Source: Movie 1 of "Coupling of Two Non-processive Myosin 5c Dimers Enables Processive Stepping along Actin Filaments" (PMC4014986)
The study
The authors purify fragments of human myosin 5c made in insect Sf9 cells, measure their ATPase kinetics, and use single-molecule fluorescence microscopy to test how single double-headed molecules, and pairs of them linked by a DNA scaffold, behave on actin filaments. There are no cells in the assay.

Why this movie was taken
It is the test of single, unlinked molecules. Each is a two-headed myosin 5c fragment (HMM, one dimer) labelled with Alexa Fluor 568, so a red spot reports labelled myosin. The assay uses actin filaments labelled with Alexa Fluor 488-phalloidin and ATP in the buffer, imaged by TIRF microscopy, which shows only fluorescence close to the glass. The text cites this movie for ATP above 10 µM; the exact concentration is not given. The first and last frames show only red signal, in one panel of 121 x 40 pixels, with no visible filament, clock or scale bar. There are 400 frames; frame interval and pixel size are not stated for this movie.

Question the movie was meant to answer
How do single myosin 5c dimers behave over time on actin at this ATP level, and does the position of each spot change or not?

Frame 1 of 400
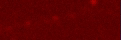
Each labelled particle is a two-headed myosin 5c fragment: two motor domains on long, light-chain-binding lever arms, joined by a coiled coil and lacking the cargo-binding tail. Each head cycles through ATP binding, which releases it from actin, then hydrolysis, rebinding, and phosphate and ADP release, with the lever swing producing force. A dimer walks only if one head stays attached while its partner finds the next site, as myosin 5a does in about 36 nm steps. If both heads are often detached together, the dimer should instead bind briefly and diffuse away. ATP above 10 µM speeds head release compared with lower ATP, so this tests whether one dimer can stay on the track and advance.

At the start, a few dimers are held near the glass long enough to register as Alexa 568 spots: one bright, two weaker and a few barely above background. Most of the weaker ones fall roughly along one oblique line, with the brightest lying off it, so they are probably bound to a single unseen actin filament; the brightest could be on another filament, stuck to the glass, or more than one molecule. Unbound dimers, diffusing too fast to form spots, probably add to the haze. One frame cannot distinguish walking from stationary or transient binding.

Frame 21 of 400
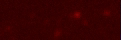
Single dimers are landing, holding one position and disappearing, with no clear sign of stepping. The brightest initial spot is gone by frame 4, which argues against lasting adhesion to the glass unless it bleached. Two neighbouring dimers that land on the row at frames 5 to 7 keep their places; one is lost at frame 18 while the other remains at frame 21. Others stay only two or three frames: one mid-row at frames 4 and 5, one near the left end from frame 6 to 8. A further dimer arrives by frame 11 and stays put. These sites extend the oblique row, strengthening the case for one unseen filament.

The row does not fill by dimers moving along it: the mid-row dimer is still at its own site when the left member of the pair begins to appear about 20 pixels away at frame 5. A dimer off that row lands by frame 5 and stays fixed. It loses about two thirds of its signal between frames 16 and 21, more than the overall dimming, so it is probably losing fluorophores or an overlapping partner. The likely cycle is actin binding, then ATP-driven release of both heads before the dimer can advance, although bleaching could mimic release.

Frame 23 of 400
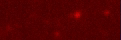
The surviving dimers stay bound where they were, while one weakly visible dimer beside the brightest is lost. It is present at frame 21, absent at frame 22 and still missing at frame 23, although the whole field is brighter by then. It is not the off-row dimer that was fading earlier, which is still bound lower in the field; the lost one was a brief visitor, first seen at frame 20. No new spot appears further along that could be the same molecule after a run, so it probably detached when ATP released both heads, or its last fluorophore bleached.

The brightest dimer, its right-hand neighbour and the lower one keep their positions to within about a pixel, as expected if at least one head holds actin without net stepping, though adhesion to the glass would look the same. The brightest dimer's apparent gain is largely shared with the background, so it is not good evidence for more myosin binding. The weak shoulder beside it, already hinted at in frame 21, could be a second dimer bound close by. Three frames are too few to rule out slow stepping.

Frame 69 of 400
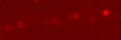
Single myosin 5c dimers keep turning over on the track: they bind, hold one position and vanish, with no run along the filament. The brightest dimer stays put through frame 33 and is gone at 34. The lower one holds its place, within about a pixel, until frame 50 and is lost by 54; its signal drops out for frame 24 alone, as a blinking dye would. A newcomer toward the left end of the row binds at frame 44 and is still fixed at 69. Another, at the right edge, is the brightest of the interval and stays from frame 31 to 45. Such landings suggest that detachment, rather than bleaching alone, empties sites, probably when both heads release before the lead head can take over.

The right-hand site is vacant from frame 31 to frame 61, then holds a brighter spot by 63. This is probably a fresh dimer on the same stretch of actin, though blinking is possible. Dimers now spread along the oblique row, strengthening the single-filament reading; off-row binders may be on other filaments or the glass. The changes around the centre between frames 31 and 38 are exchange: a dimer beside the brightest is lost at 34, and its neighbourhood stays dark for about three frames before another lands about six pixels away. To the left, a newcomer appears at 38 while the older dimer beside it is still bound.

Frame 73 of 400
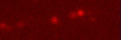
Single dimers keep exchanging on the track, with binding and loss now resolved frame by frame. At the centre of the row, only a weak signal marks one site at frame 69; a bright dimer occupies it at frame 70 and stays there through frame 73. Another lands near the left end by frame 70 and also holds its place.

The bright right-hand dimer keeps its position, weakens sharply at frame 72 and is gone at frame 73. A new dimer appears well to its left at frame 72, but a faint trace there at frame 71, while the right-hand dimer is still bright, favours independent binding. No intermediate positions suggest a walk, though release and rebinding cannot be excluded.

Beside this newcomer, the existing signal shifts about three pixels left between frames 69 and 71. It elongates midway, so two unresolved dimers probably exchanged, but a short move remains possible. Both heads probably release before a dimer can advance; bleaching could also explain individual losses.

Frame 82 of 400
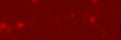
Single dimers again leave the track from the positions they held, one at a time and without advancing. The bright dimer in the middle of the row is lost between frames 73 and 75, and no spot of similar brightness turns up further along. To its right, two neighbours keep their spacing until the right one weakens at frame 77 and is gone by 79. The left one then stays in place before almost vanishing by frame 81. Because the gap between them never narrows, two separate losses fit better than one dimer stepping. Each loss is probably release of both heads, though bleaching is possible.

Meanwhile the weak dimers at the far right and near the left end brighten in place by frame 82, partly with the background. Unresolved second binders or closer contact with the glass could explain the rest. Two more dimers bind off the row, at the upper edge, by frames 79 and 82, so myosin is still landing, possibly on another filament or the glass.

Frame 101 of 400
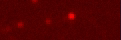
Dimers continue to bind and leave without a clear run, and residence times now differ widely. The dimer near the left end and the one at the upper edge hold their places throughout. Slow release of an actin-bound head could explain this, but so could adhesion to the glass. The signal at the left edge nearly doubles by frame 85, halves around 91 and 92, and is lost abruptly between 98 and 99. Such steps suggest a second dimer, or extra dye, sharing the site for a while.

On the right, binding is much briefer. The right-hand dimer is lost at frame 83; one dark frame later another appears about ten pixels up and to its right, only to vanish at 88. Further binders come and go between frames 89 and 98. The dark frames and wide gaps favour separate dimers over hops.

A new mid-row dimer appears by frame 98 and is still there at 101. To its right, a weak, elongated signal, formed at about 96, becomes a compact, very bright spot centred about two pixels further right, despite a darker background. A newly bound dimer, perhaps carrying more dye or joining another, fits better than stepping, since stepping would not add brightness.

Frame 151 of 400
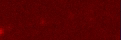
Turnover has now cleared the bright dimers bound at frame 101, though a faint signal stays at the left end of the row and another at the site of the very bright dimer. The mid-row dimer and the very bright one beside it are lost by frame 109. The long-lived dimer near the left end keeps its exact position to frame 110 and is gone by 111, after about 67 frames, weakening the case for permanent adhesion, though a stuck molecule could have bleached. New dimers still land, including two bright neighbours by frame 121, one at the left end from 136 and one at the left edge by 151, so labelled myosin is not exhausted. Many of these landings fall on the same oblique line, again fitting one filament.

The bright neighbours could be mistaken for walkers, but they exchange in place. A third dimer binds about three pixels beyond the right one at frame 127; both show together for two frames before the original is lost. At frame 130 a new signal appears about three pixels from the left dimer while that dimer is still bright, and by 131 only the newcomer remains, fixed until it is lost at 137. In both cases old and new signals coexist and their sum nearly doubles, so two molecules shared the track. Brief attachment, ended by release of both heads, remains the likeliest account.

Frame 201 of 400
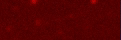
Dimers keep binding, holding their positions and leaving, and the brightest mid-row signal does not run along the track. The weaker dimer seen at 151 disappears at 152 as a new signal rises about six pixels to its right and soon becomes nearly three times as bright. One dimer stepping would not brighten so much, so a separate landing is likelier. From about frame 155 that signal holds two members roughly three pixels apart; the right one is lost at 164 and the left one stays fixed until 178. The slight shift back to the left is therefore the loss of one overlapping dimer, not a step.

Residence remains uneven. A weak signal at the left end of the row persists throughout this interval and before it, so slow release, rebinding or adhesion to the glass could explain it, and a dimer at the lower right stays from 176 to 194. Others last only a frame or two. New binders from left to centre again follow the oblique row, while several on the right lie off it.

The upper right signal is about two pixels higher at 201 than at 193. Its site is empty from frame 195 to 200, so a fresh dimer, not a move, accounts for the change.

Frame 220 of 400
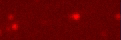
Two newly bound dimers now hold their positions while their neighbours exchange, and neither one walks. The upper pair from frame 201 is lost one at a time, by frames 204 and 207. By frame 204 a bright dimer has landed right of centre with a weaker one about five pixels to its lower left. The two stay resolved through frame 207 and the partner is lost by 214, while the bright dimer keeps its place to frame 220. The spacing never closes, so one dimer probably released, or bleached, independently of the other. The bright one's extra intensity by frame 207 could reflect an overlapping binder.

Near the left end, another dimer binds by frame 211 and is still fixed at 220. These two fall with a weak mid-row binder, held from about 214 to 218, on nearly one oblique line, as expected for one filament; the lost partner lay below it. Several others come and go, including one to the right of the bright dimer that holds its place for about five frames around 217. The longer stays are probably slow release of a bound head, though adhesion to the glass remains possible.

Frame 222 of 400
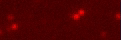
A fresh dimer binds beside the bright one right of centre, which does not move. Only a weak signal marks its site at frame 221, about five pixels to the right and four up, and by frame 222 a bright, compact spot sits there. Because the faint signal is already at the final position, landing partway through that exposure fits better than stepping across the gap.

The older dimer dims somewhat, partly with the background. If it included the overlapping binder suspected earlier, that molecule could have released and rebound nearby, but nothing marks such a path. The newcomer occupies, within about a pixel, a stretch of the row that also held dimers at frames 72 to 77 and 119 to 126, so it is probably on the same filament.

The dimers near the left end, right edge and lower right keep their places, probably through a bound head, though three frames cannot exclude slow stepping or adhesion.

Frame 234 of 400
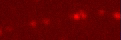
Dimers exchange one by one at fixed sites, and the bright cluster shows how this can mimic a step. By frame 226 the upper dimer's signal extends to its lower right, as if a third dimer has bound beside it. Both stay overlapped until the upper one nearly vanishes at frame 234, leaving the lower-right signal. Because the two signals coexist, the apparent shift is better explained by independent binding and loss. The left member never moves.

Near the left end, the off-row dimer is lost by frame 226; the brighter one fades in place at frame 230 and is gone by 232. A dimer appears roughly 18 pixels further right at frame 232 and stays put. With no intermediate position seen, it is probably a separate landing, though rebinding is possible. It joins a dimer that bound by frame 228, again filling the oblique row, as expected for one filament. The lower-right dimer also leaves by frame 232. Release of both heads remains likeliest, but bleaching could explain single losses.

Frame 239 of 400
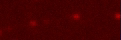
Single dimers keep binding beside one another and leaving without advancing. The bright dimer right of centre keeps its place throughout. Its signal begins to spread left at frame 235, stretches clearly over a few pixels at 236 and 237, and is compact again at its original position by 238. A walking dimer would carry its own spot forward, so a second dimer probably bound alongside for a few frames, then released. The right-hand partner also stays fixed, weakens and is gone at 239, after the last trace of the upper dimer is lost at 235.

The weak dimer further right disappears at 236 with no displaced successor. In the left-hand pair, the right member holds its position to 238 and nearly vanishes at 239, a larger loss than the field-wide dimming, while its neighbour remains. The unchanged spacing before each loss fits independent release of both heads, though bleaching is possible. The right-edge dimer shifts by only about a pixel as its signal narrows, so loss of an overlapping binder is likelier than a step.

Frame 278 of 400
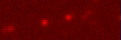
Single dimers keep clearing the track and rebinding it, with no run seen. The long-held bright dimer right of centre is lost at frame 242, the right-edge dimer fades at the same time and is gone by 248, and the dimer left of centre is lost by 252. The middle of the row shows the turnover best: a bright dimer holds one site from frame 250 to 253, the site is then empty for more than twenty frames, and another binds about three pixels to the left at 276. That gap excludes a step, and fits a fresh landing after ATP released both heads.

Farther right, a weak signal present at one site through frame 266 gives way at 267 to a bright dimer about three pixels left, which holds its place at 278. A new binder overlapping or replacing the weak one is likelier than stepping, which would not add brightness. A dimer well below the row binds from frame 261 to 265 at the point held by the lower dimer in the first fifty frames. That point lies off the row, so it may be on another filament or a sticky patch of glass. One more binds to the right, below the row, and holds its place from about 248 to 263. The three bright signals at 278 again fit one oblique filament.

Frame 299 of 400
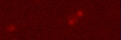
Single dimers again bind next to occupied sites and leave without advancing. The mid-row dimer stays put at frame 281 while a second, brighter one lands about four pixels to its right; both are gone by 285. Because the two coexist, the newcomer cannot be the first dimer after a step.

The same holds farther right: the bright dimer keeps its place through frame 289 and is lost by 292, while a partner just below it, present by 285, stays fixed to 299. A site up and to the right is occupied at 285, nearly empty at 289 and occupied again from 292, probably by a fresh dimer, though blinking is possible. The dimer beyond it holds its place from 289 to 295 and is lost by 299, with nothing farther along.

Those three sites lie on a steeper line than the earlier row, perhaps a bend or second filament. Release of both heads remains likeliest, with bleaching possible. The left-end signal persists, shifting only slightly, so slow release, rebinding or adhesion could all explain it.

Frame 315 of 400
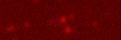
Single dimers refill much of the track after a sparse spell, and most hold the sites where they bind. By frame 302 the lower member of the right-hand pair is lost, and the upper signal lies about four pixels farther right and slightly up. It then stays fixed through frame 307 and is gone by 310. A short move between frames 299 and 302 is possible, but with no further advance, loss and fresh binding are likelier.

A second dimer lands beside the left-end one at frame 302 and is gone by 304, while the original signal stays, again showing independent binding.

By frame 315 a bright mid-row dimer occupies a site only faintly marked at 312. The bright one below it lies about four pixels above a weaker signal that had nearly vanished by 312, so it is probably a new landing. Five occupied sites again trace the oblique row, as expected for one filament; the lower dimer and a persistent right-hand one lie off it. Release of both heads still best explains this turnover, though bleaching could cause individual losses.

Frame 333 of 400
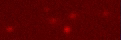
The clearest binding event here is one dimer that lands on an empty site above and to the right of the row at frame 316, holds it through 329 and is gone at 330. A weaker dimer appears about 18 pixels farther right at frame 329, while the bright one is still in place, and is still there at 333. Because the two coexist, this is a separate landing, not a walk.

The mid-row dimer fades in place and is lost by 330. Its signal falls in steps, at about frames 318 and 324, as several fluorophores or overlapping binders going one by one would do. The dimer below fades too, then a bright signal returns within about a pixel at 331, probably by fresh binding, although dye recovery is possible.

Two weaker row signals re-form about two pixels to the right, one brighter by 331, the other at 333 after nearly vanishing. Replacement is likeliest, but short moves remain possible. Release of both heads still fits best.

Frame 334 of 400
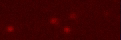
Over this single frame, four dimers stay bound where they were while two weakly visible ones drop out, so binding and loss go on without stepping. The dimer above the middle of the row is no longer detectable at frame 334, and the one far to the right, which appeared by frame 333, is reduced to a trace. The whole field dims too, but these signals fall further than the background, and no displaced successor appears nearby. Both heads probably released, though bleaching, or a faint signal lost in the noise, remains possible.

The left-end dimer, the lower bright one and the one above it keep their positions to within about half a pixel, and their dimming is largely shared with the field. The mid-row signal instead stands out more clearly, with less than a pixel of shift. A second dimer binding unresolved beside the first would explain that better than a step, which adds no fluorophores, but one frame could be noise.

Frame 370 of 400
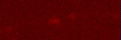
Single myosin 5c dimers again bind at fixed points and leave without running, shown best by one that lands below the row at frame 349. Its site is empty at 346; the dimer then holds position through 365, within about half a pixel along the field edge, and is gone by 370. Its unusual brightness suggests extra dye or several molecules, and it may sit on another filament or the glass. The edge clips its signal, so movement out of view cannot be ruled out.

The left-end and lower dimers are largely lost by frame 340, and the mid-row one by 346. A weak mid-row signal returns by 364, then brightens and spreads about four pixels right at 370. Its left side persists, so a second binder fits better than a step.

The dimer on the row right of centre stays within about a pixel throughout, while its signal drops after 344, recovers from 355 to 358 and falls back to a weak level at 359. Loss and rebinding at one site, or dye going dark and recovering, would give this, and a faint signal remains there as if some myosin were held by a slowly releasing head or by the glass. Release of both heads remains the likeliest cause of the losses, with bleaching possible.

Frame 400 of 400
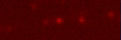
Single myosin 5c dimers are still landing, holding position and leaving at the end, without a sustained run along actin. Two mid-row dimers, resolved by frame 386, keep their roughly 12-pixel spacing through frame 400 while the left one drops sharply at 396 and 397 and the right one brightens, so neither steps toward the other. The right one's signal had shifted about three pixels within frames 382 to 384; replacement is likelier, but a short move is possible.

The upper right site is occupied at frame 375, empty from 377 to 382 and occupied again from 383, by rebinding or dye recovery. Bright signals then appear lower, at 390 and again at 395, which could be taken for a walk. But the upper dimer is nearly gone at 389, before the next appears about five pixels away at 390; that one is gone by 393, and nothing bright shows at either site for two frames before the last lands about ten pixels away and stays fixed to 400. These dark gaps favour separate landings.

Overall, a lone dimer probably releases both heads before it can advance, although bleaching limits certainty. In other work human myosin 5c has a low duty ratio, limited by phosphate release (PMC11008601), so each head spends much of its cycle off actin. Sustained transport may then need several motors together, as the DNA-linked pairs are designed to test.

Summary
Each myosin 5c dimer binds actin through two ATP-driven heads. ATP releases a head; hydrolysis, rebinding and product release follow. Walking requires one head to stay attached while the other finds the next site. Over the movie, single dimers repeatedly landed, held one position and vanished. Landings filled an oblique row, probably one unseen filament, from frame 1 to 400. Taken together, many of the others trace lines that meet or run near this row on its right side, so they are probably on crossing or branching filaments rather than on bare glass. The starting bright dimer was gone by frame 4. At frames 72-73 one dimer was lost at its own site while another appeared well away. The bright dimers bound at frame 101 had all left by 111. A bright dimer right of centre stayed fixed from 204 to 241 while neighbours came and went, including one landing at 222. Two faint signals on the row, at the left end and right of centre, lasted almost the whole movie and may be stuck or repeatedly replaced. Binding was still occurring at frame 400. Both heads probably release before a lone dimer can advance, although bleaching could cause individual losses. Real durations are unknown because the frame interval is not given.

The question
At this ATP level, single dimers bind for a limited time, keep their position and disappear, and none shows a sustained run. Position against time gives upright tracks along the whole row, and most longer stays end within one pixel of where they began. Spots in Supplementary Movie 2 of the same paper do trace slanted paths, so runs of that kind would have been recognisable. The absence of long runs is clear; the cause is not. Frames 127-131, 155-164 and 328-330 are among the best evidence, because old and new signals coexist where a step might have been suspected. Short moves at 151-152, 301 and 382-384 are not strictly excluded, since one signal falls as another rises three to six pixels away. A low duty ratio, known for human myosin 5c (PMC11008601), fits the lack of walking but is not measured here. Without visible actin, a scale or a frame interval, I cannot measure steps below a pixel, confirm that every dimer is on a filament, or separate release from bleaching in each case.

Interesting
First, residence varies widely: typically about 8 frames, from one or two to about 67 (44-110 near the left end). Dimers may bind by one head or two, and some may stick to the glass. The spread is clear; its cause is uncertain. Dwell times could be compared across ATP concentrations, laser powers and actin-free glass.

Second, dimers often bind beside occupied sites (127, 222, 225, 235-237, 281). In the second half of the movie about 64% of landings fall within two pixels of a first-half landing, against about 16% expected by chance. A confined actin track would explain most of this, so confidence in cooperation between motors is low. Landing distances along visible actin could be tested against random placement with myosin concentration varied.

Third, several signals change in steps (left edge around 80-99, mid-row at 318-329), and one site blinks off for a single frame (24). Multiple dyes, overlapping dimers and dye blinking could each contribute, so not every loss is a release. Faster imaging of two-colour dimers on polarity-marked filaments would separate dye loss from detachment and show whether the rare short shifts belong to one molecule.

